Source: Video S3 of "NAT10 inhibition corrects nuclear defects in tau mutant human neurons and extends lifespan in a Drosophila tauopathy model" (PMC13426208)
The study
The authors grow cortical excitatory neurons from human iPSCs, some from people with frontotemporal dementia carrying the MAPT (tau) mutation IVS10+16, and test what blocking the acetyltransferase NAT10, with the small molecule Remodelin, does to these cells.

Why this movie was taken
It is one of four example movies (control, isogenic control, patient A, patient B) used to track microtubule growth. This one shows MAPT IVS10+16 patient A neurons. Left panel: vehicle (DMSO). Right panel: Remodelin, 24 h. The panels are different fields of cells. Grey signal is EB3-GFP, a protein that binds microtubule tips, expressed from the neuron-specific Synapsin1 promoter; moving spots are read as growing microtubule ends. Live single-plane confocal imaging, 63x objective, stated as 1 frame per second; the figure analysis used 150 s movies. The file has 225 frames, so how its frames map to real time is unsure. No clock or scale bar is visible in the frames supplied; the text labels are in the opening frame but not the last.

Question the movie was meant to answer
How do EB3-GFP spots move and how long do they last in patient A neurons, and do the vehicle and Remodelin panels differ?

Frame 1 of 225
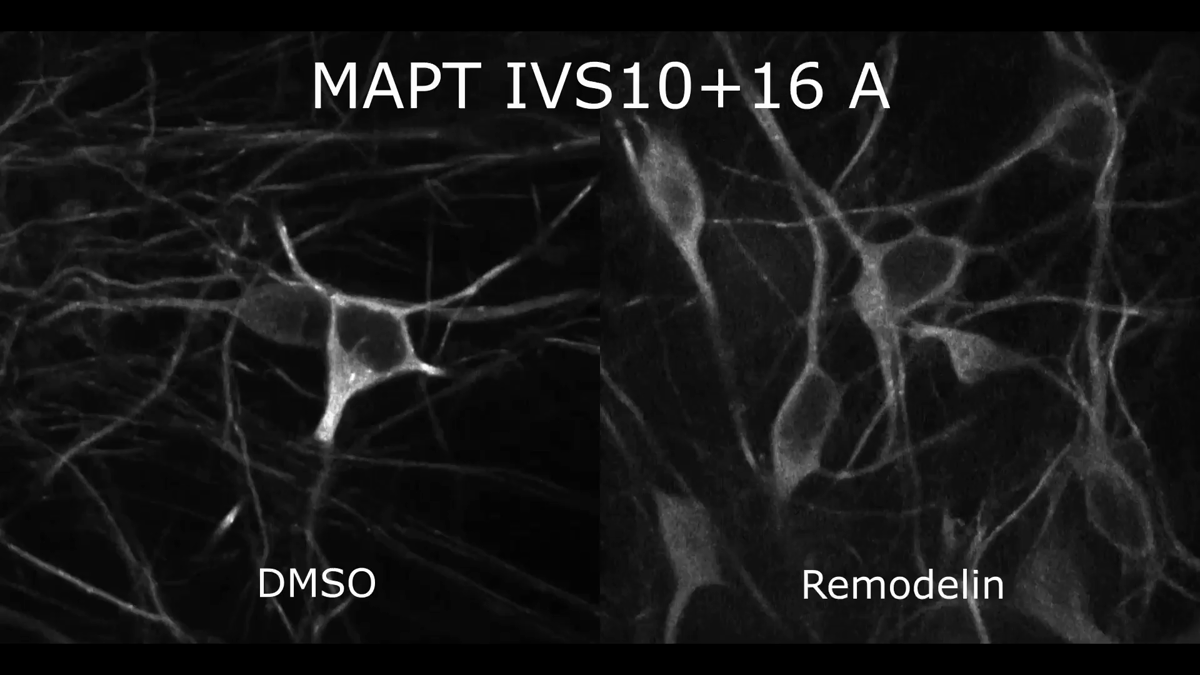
These human cortical neurons are caught in their microtubule machinery: EB3-GFP, made only in neurons from the Synapsin1 promoter, binds the GTP-tubulin cap at growing microtubule ends and lets go as the cap hydrolyses or is lost. A growing end should therefore travel as a comet that fades when growth pauses or collapses, while unbound EB3 fills the cytoplasm. Microtubules carry cargo through axons and dendrites, and tau binds along their lattice and tunes their dynamics. From other work, IVS10+16 increases exon 10 inclusion, and so four-repeat tau. The experiment asks whether 24 h of Remodelin, used to block NAT10, changes comet movement or lifetime.

At this moment, neurons in both fields have somata and extended neurites, and their nuclei mostly appear as darker ovals because EB3-GFP is largely cytoplasmic. The vehicle field has one strongly expressing multipolar neuron beside a dimmer one, within a dense neurite mesh; the Remodelin field has more somata in focus, with thick proximal processes. Fine speckles there could be comets, but a still cannot separate growing ends from lattice-bound or pooled EB3. The brightness and density differences probably reflect expression level and choice of field, so they say nothing yet about the drug.

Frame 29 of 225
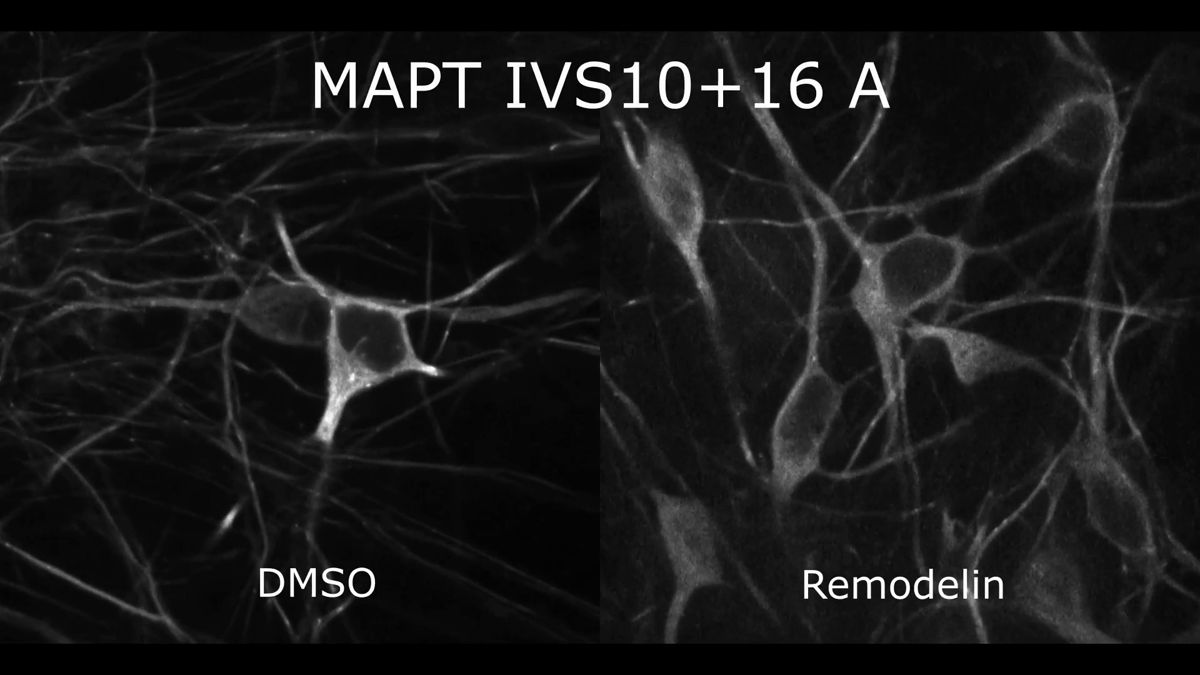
Microtubule ends are growing through these neurons: EB3-GFP comets travel along neurites of both fields while somata, nuclei and main processes hold their places. Every third frame repeats the one before, so the file holds 150 separate images, as expected for 150 s at one per second, and this interval covers about 19 s. In the vehicle field, two comets on the neurite descending past the dimmer soma approach each other, one growing away from that soma and one toward it. The neurite therefore holds microtubules of both orientations, or two neurites lie together. In the Remodelin field, comets on the thin neurite beside the elongated soma run toward that soma. Most advance about half to three-quarters of a nuclear width per minute, roughly 0.1 µm/s if a nucleus is near 10 µm wide.

Not every bright spot is a comet. In the strongly expressing vehicle neuron, a compact spot beside the nucleus stays put, so it is more likely a centrosomal or other stable EB3 pool. A thin EB3-containing strand also indents that nucleus, probably cytoplasm and microtubules in a nuclear-envelope fold. In other work, about 40% of IVS10+16 neurons had such invaginations against under 10% of controls (PMC6335264); this one cell cannot show that the mutation caused it.

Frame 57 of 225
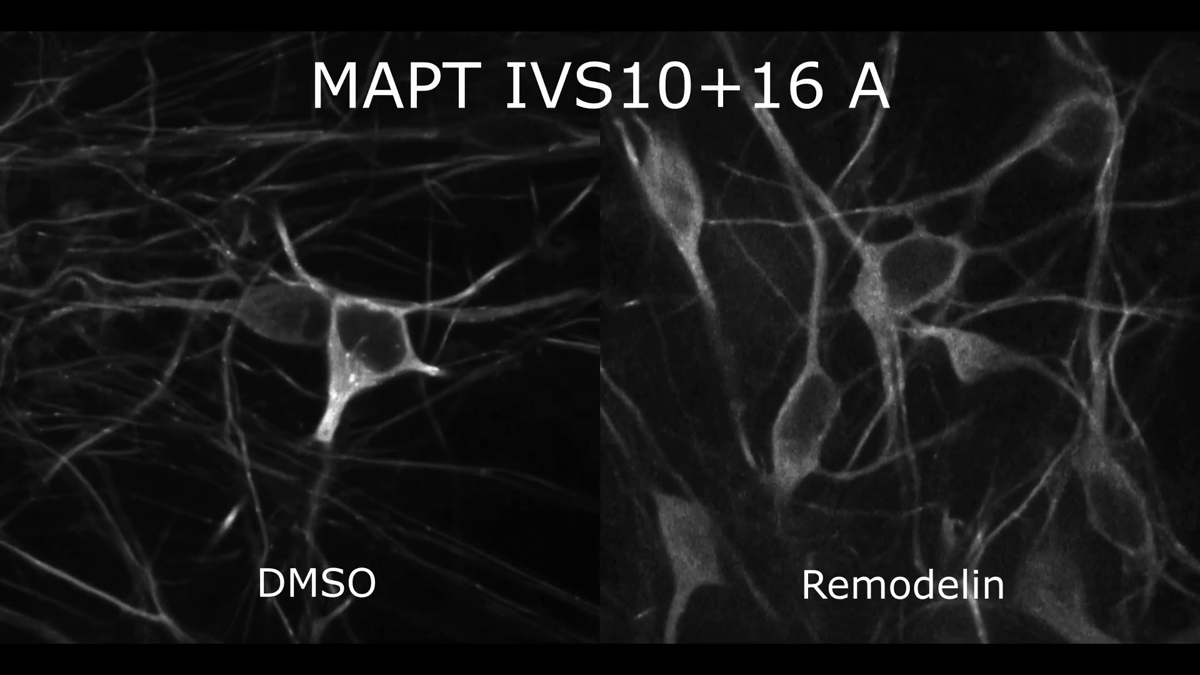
Microtubule ends keep growing along neurites whose form is unchanged. In the Remodelin field, EB3-GFP comets on the thin neurite crossing above the central cells advance one after another toward the elongated soma, so 24 h of the drug has not abolished growth. One punctum on that neurite keeps its place before fading about midway, as a paused end or local EB3 pool would. In the central soma, bright puncta crowd the cytoplasm beside the nucleus early on, then give way to a finer, differently placed scatter; these are too crowded to follow, so ends leaving the single focal plane could look the same.

Below that soma, the two processes lying side by side carry comets in opposite directions: away from the cell body in one, toward it in the other. In other human neurons axons have mostly outward-growing ends while dendrites carry both (PMC11699562), so the pair may be two kinds of process, or one may belong to another cell.

In the vehicle field, the two comets on the neurite below the dimmer soma keep closing on each other. The strongly expressing vehicle neuron keeps its juxtanuclear spot and nuclear indentation.

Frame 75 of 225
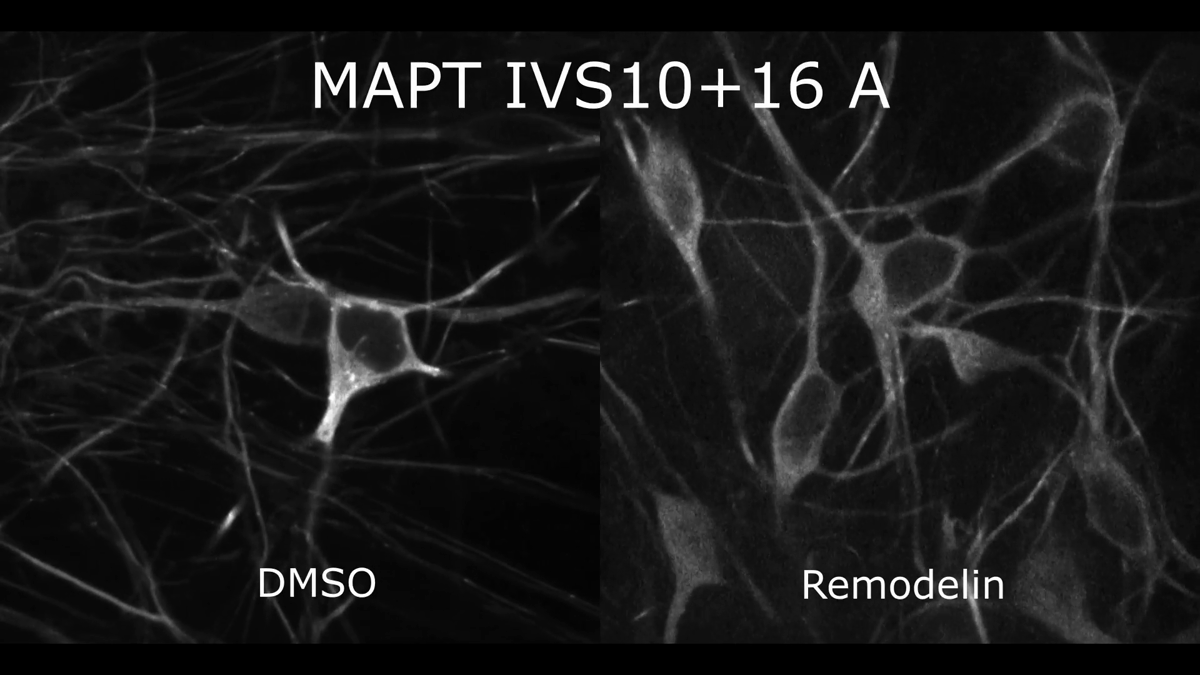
Microtubule ends in the two processes below the central Remodelin-treated soma grow in opposite directions, so the beads of EB3-GFP lining them are moving comets. Over these twelve images, about 12 s, comets in one process advance away from the soma at roughly two-thirds of a nuclear width per minute, while those in its neighbour advance toward it. Each keeps its identity from image to image, so these caps outlast the interval rather than forming and vanishing between samples.

Where a thin neurite meets one of these processes, a bright spot stays in nearly the same place. Overlapping neurites could add their EB3 signals there, with passing comets raising them briefly; a local growth site is also possible.

On the thin neurite crossing above, another comet continues toward the elongated soma. In the vehicle field, the converging pair of comets comes still closer and the juxtanuclear spot stays fixed. Growth is thus directed and sustained in both conditions.

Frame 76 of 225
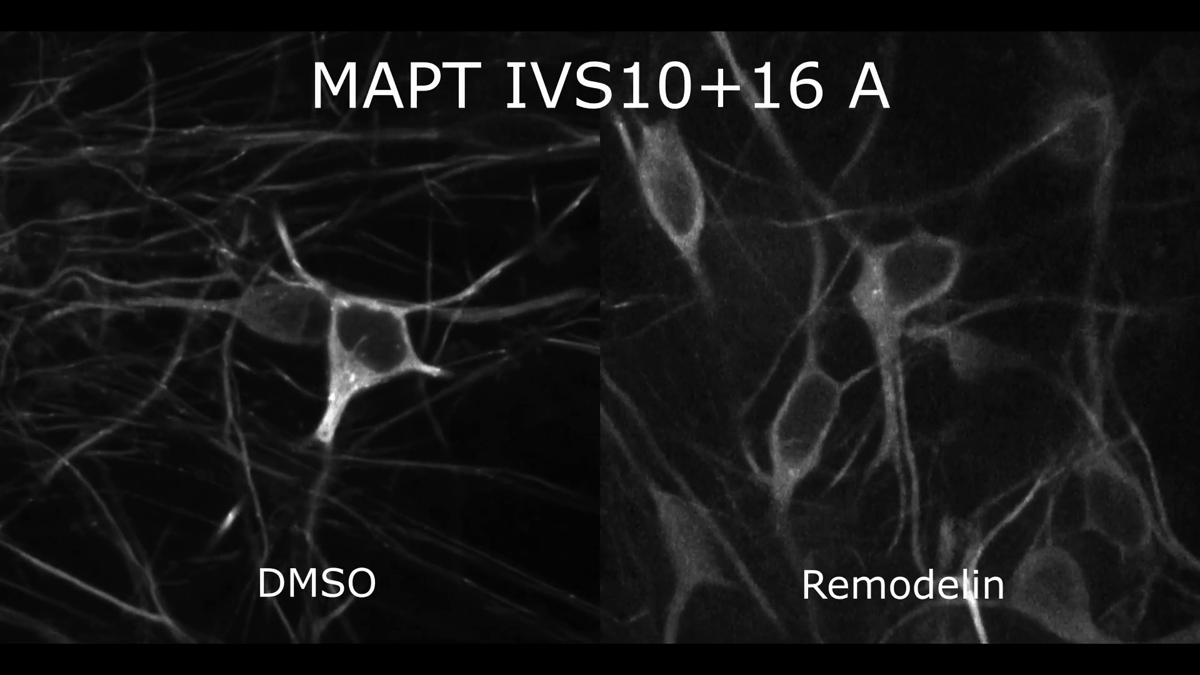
The neurons did nothing large here: the Remodelin field is suddenly sampled at a different depth. In a single image step, several neurons and neurites dim together while others gain definition, yet cell positions hold and the vehicle field keeps its ordinary pace of change. Neither EB3 loss nor microtubule collapse would remodel separate cells this abruptly, so the microscope was probably refocused about 50 s into the recording.

The microtubule ends themselves seem to carry on through the step. In the paired processes below the central soma, a comet heading away from the cell body and another heading toward it reappear close to where their previous paths predicted. Little time can therefore have been lost, which argues against a long cut or a restart. Comets that vanish here simply left the plane, so their disappearance is not the end of growth.

The new plane shows more of these cells' architecture. The central neuron has a bright EB3-GFP spot beside its nucleus, perhaps growing ends or a centrosomal pool, and its paired processes can be followed farther. The neuron below shows a clearer cytoplasmic rim, and a thin EB3-containing line now crosses its lower nucleus, possibly cytoplasm in an envelope fold.

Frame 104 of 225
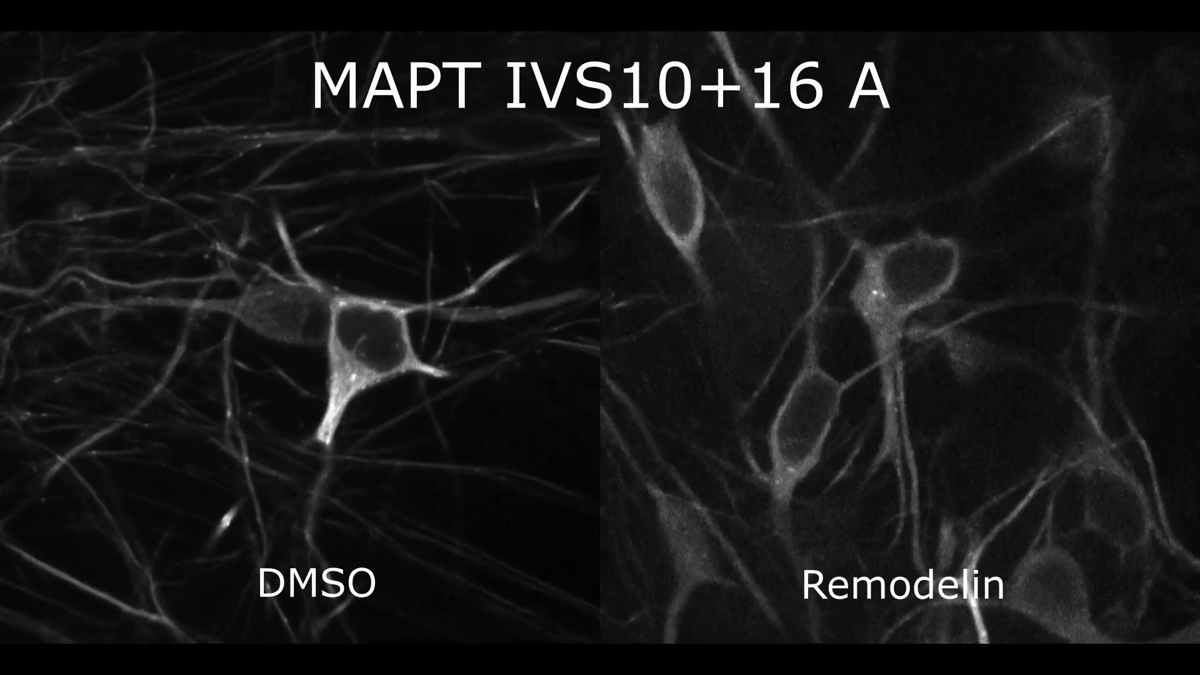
Microtubule ends in the Remodelin-treated neurons keep growing in fixed directions: along the paired processes below the central soma, EB3-GFP comets run away from the cell body in one and toward it in the other, as they did before the change of depth. The same polarity in two planes means it belongs to these processes rather than to the focus. On the thin neurite above, a comet moves steadily toward the elongated soma throughout this interval of about 19 s.

The brightest spot beside the central nucleus behaves differently. It stays in the same place throughout, so a single growing end is unlikely. A centrosomal or other stable EB3 pool fits better, perhaps with repeated growth from that site, though no centrosome marker is present.

The vehicle neuron likewise keeps its juxtanuclear spot and nuclear indentation. On the neurite below the dimmer soma, the two approaching comets meet, after which only a nearly stationary spot remains. They may have stopped on reaching each other's track or merely overlapped. Stable pools and moving ends therefore coexist in both conditions.

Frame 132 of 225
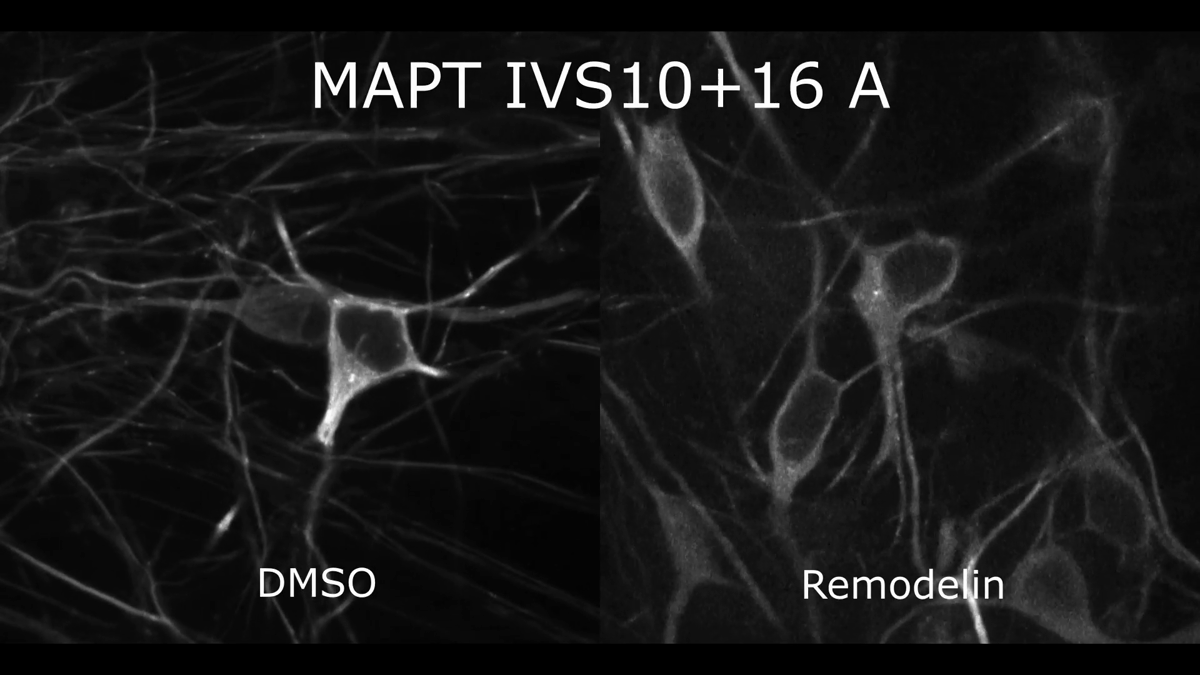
Microtubule ends grow in both directions along the thin neurite beside the central Remodelin-treated soma. One EB3-GFP comet near the cell body finishes a run toward it, others farther out also head that way, and one between them grows outward. A single narrow process with mixed polarity would suggest a dendrite, since axons in other human neurons have mostly outward-growing ends (PMC11699562), though two neurites too close to separate would look the same.

The central neuron's juxtanuclear spot persists, supporting a stable, perhaps centrosomal, EB3 pool. In the neuron below, the faint EB3-containing line still crosses the lower nucleus, possibly cytoplasm in a nuclear-envelope fold. If so, nuclear folding is not confined to the vehicle field, but two cells cannot tell us about mutation or drug effects.

The vehicle neuron keeps its bright spot, while its nuclear indentation looks less distinct by the end, as slight focal drift could produce. On a neurite beyond it, one comet grows steadily away from the soma through the whole interval, at about half a nuclear width per minute.

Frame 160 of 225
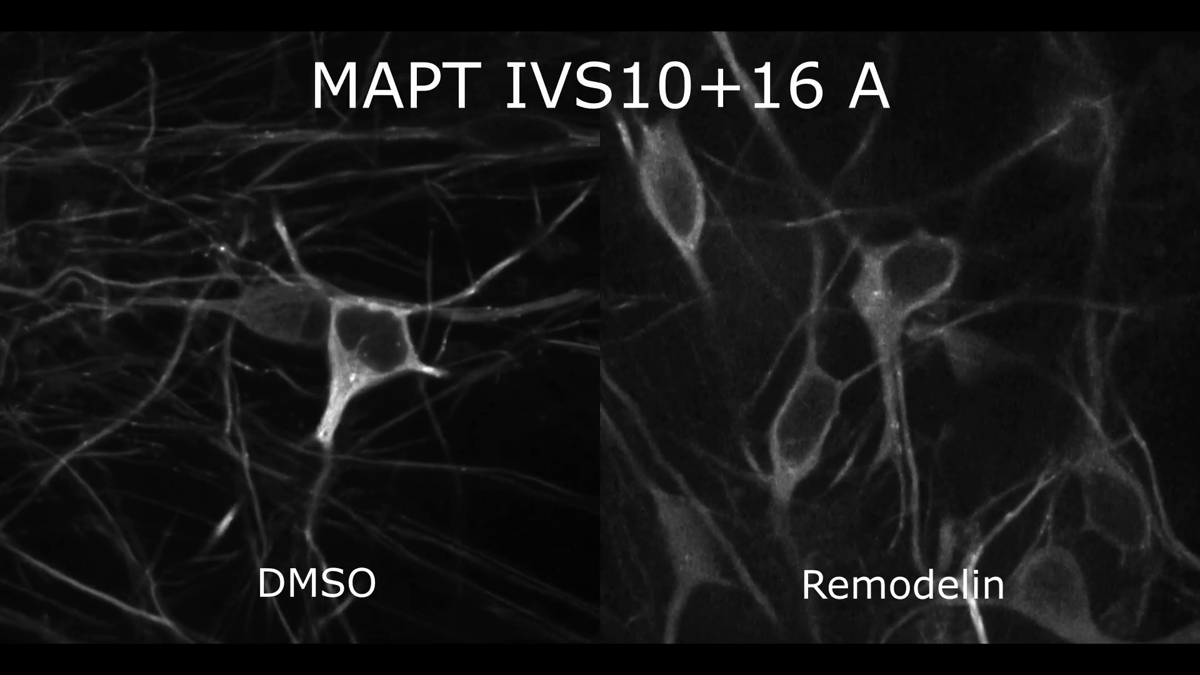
EB3-GFP gathers on a vehicle neurite while microtubule ends elsewhere keep travelling. Above the dimmer vehicle soma, a punctum on a thin neurite roughly doubles in brightness and stays bright to the end. It creeps only a small part of the distance that comets nearby cover in the same 19 s, so a slowing end, a swelling, a crossing or a site of repeated growth fits better than a freely growing cap. A small focus change could also have added to its brightness. By contrast, the long-lived comet on the neurite beyond the bright neuron keeps advancing away from the soma.

The strand indenting the strongly expressing vehicle nucleus is more distinct again, supporting a lasting fold whose earlier fading was focal. The juxtanuclear spot beside it also persists.

In the Remodelin field, the central neuron's juxtanuclear spot keeps both its place and, apart from image noise, its brightness. Comets still run along the paired processes below it, and on the neurite beside the soma they continue in both directions, so growth remains active about 100 s into the recording.

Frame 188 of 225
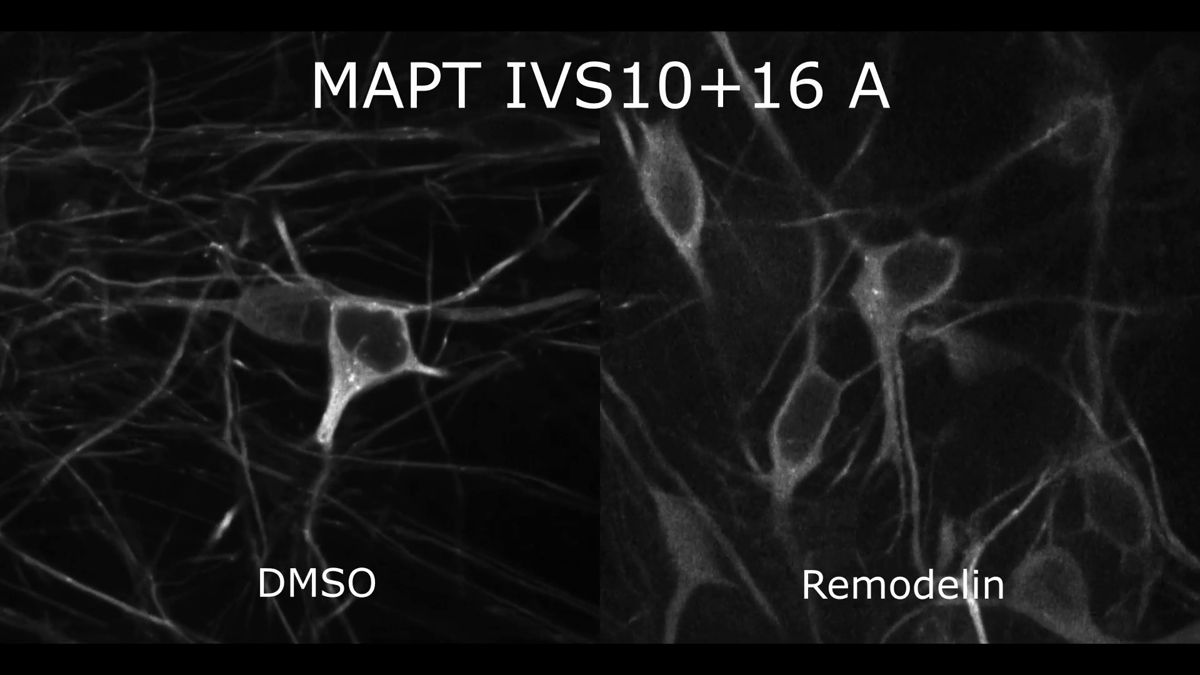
A microtubule end probably grows along the neurite below the dimmer vehicle soma and then stalls. Its EB3-GFP punctum advances toward the neighbouring vertical neurite at about half a nuclear width per minute, a comet's pace, and brightens strongly on the way. It then stops and begins to fade, while still brighter than at the start. The rise could come from several ends gathering, or from the comet entering better focus.

Beside the strongly expressing vehicle nucleus, smaller EB3 puncta appear around the stable pool, one after another rather than together: first at the base of the nuclear indentation, then closer to the pool. Because they arrive singly while the field's sharpness holds, short-lived growing ends near an organizing site fit better than a focus shift. The pool itself has not broken apart.

The punctum on the thin neurite above the dimmer soma fades with little advance, leaving smaller spots nearby. That still argues against a freely travelling cap.

In the Remodelin field, the central juxtanuclear spot is steady. Comets continue on the neurite beside that soma, so growth continues there too.

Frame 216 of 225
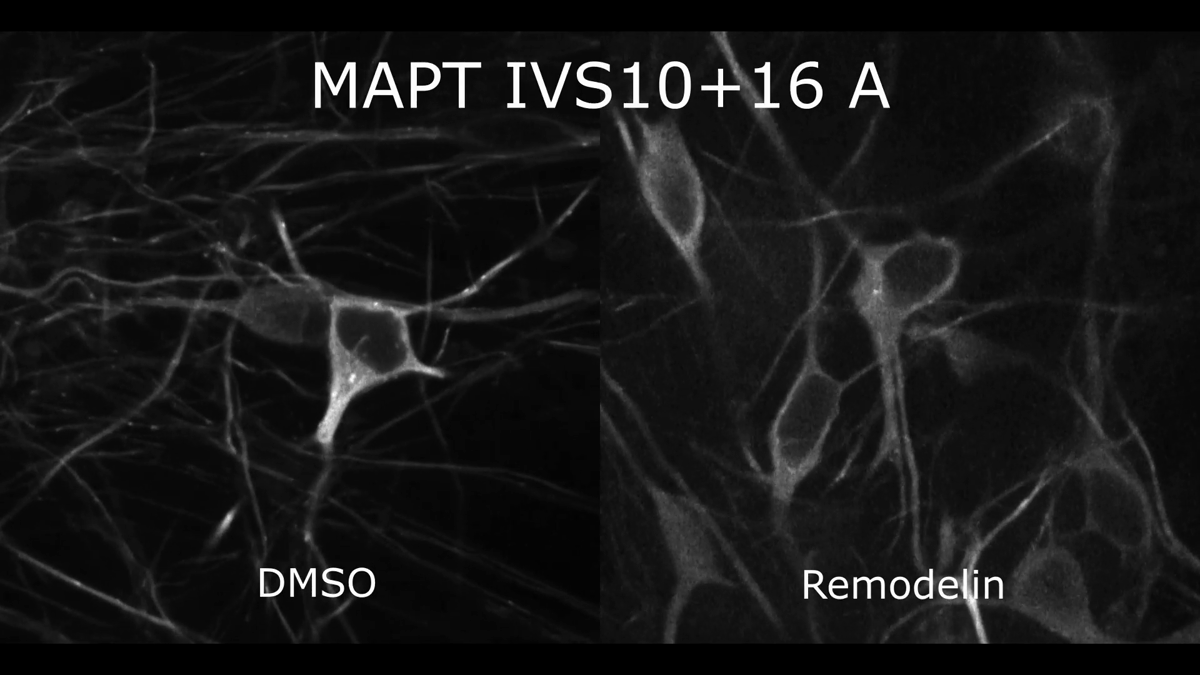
Growing microtubule ends probably come and go around a lasting EB3-GFP pool in the strongly expressing vehicle neuron. The smaller puncta near its nucleus are lost one by one over the interval, while the compact spot stays in place and dominates again. The satellites could have been short-lived caps leaving a centrosomal region, or structures that slipped out of focus. The nuclear indentation remains visible, which makes a large focus change less likely. In the thin cytoplasm above this nucleus, a punctum visible at the start fades and then returns at nearly the same place near the end, so this looks like a recurring EB3 site rather than one new cap.

The punctum on the neurite below the dimmer soma, which had already stopped advancing, fades within the first half of the interval. That is how a comet's run should end: growth stops and EB3 is released from the cap, although slight defocus could add to it.

Other comets still travel in both fields, including one on the thin neurite of the Remodelin field that continues toward the elongated soma. The central Remodelin neuron's juxtanuclear spot also persists. Both conditions retain stable pools and moving ends.

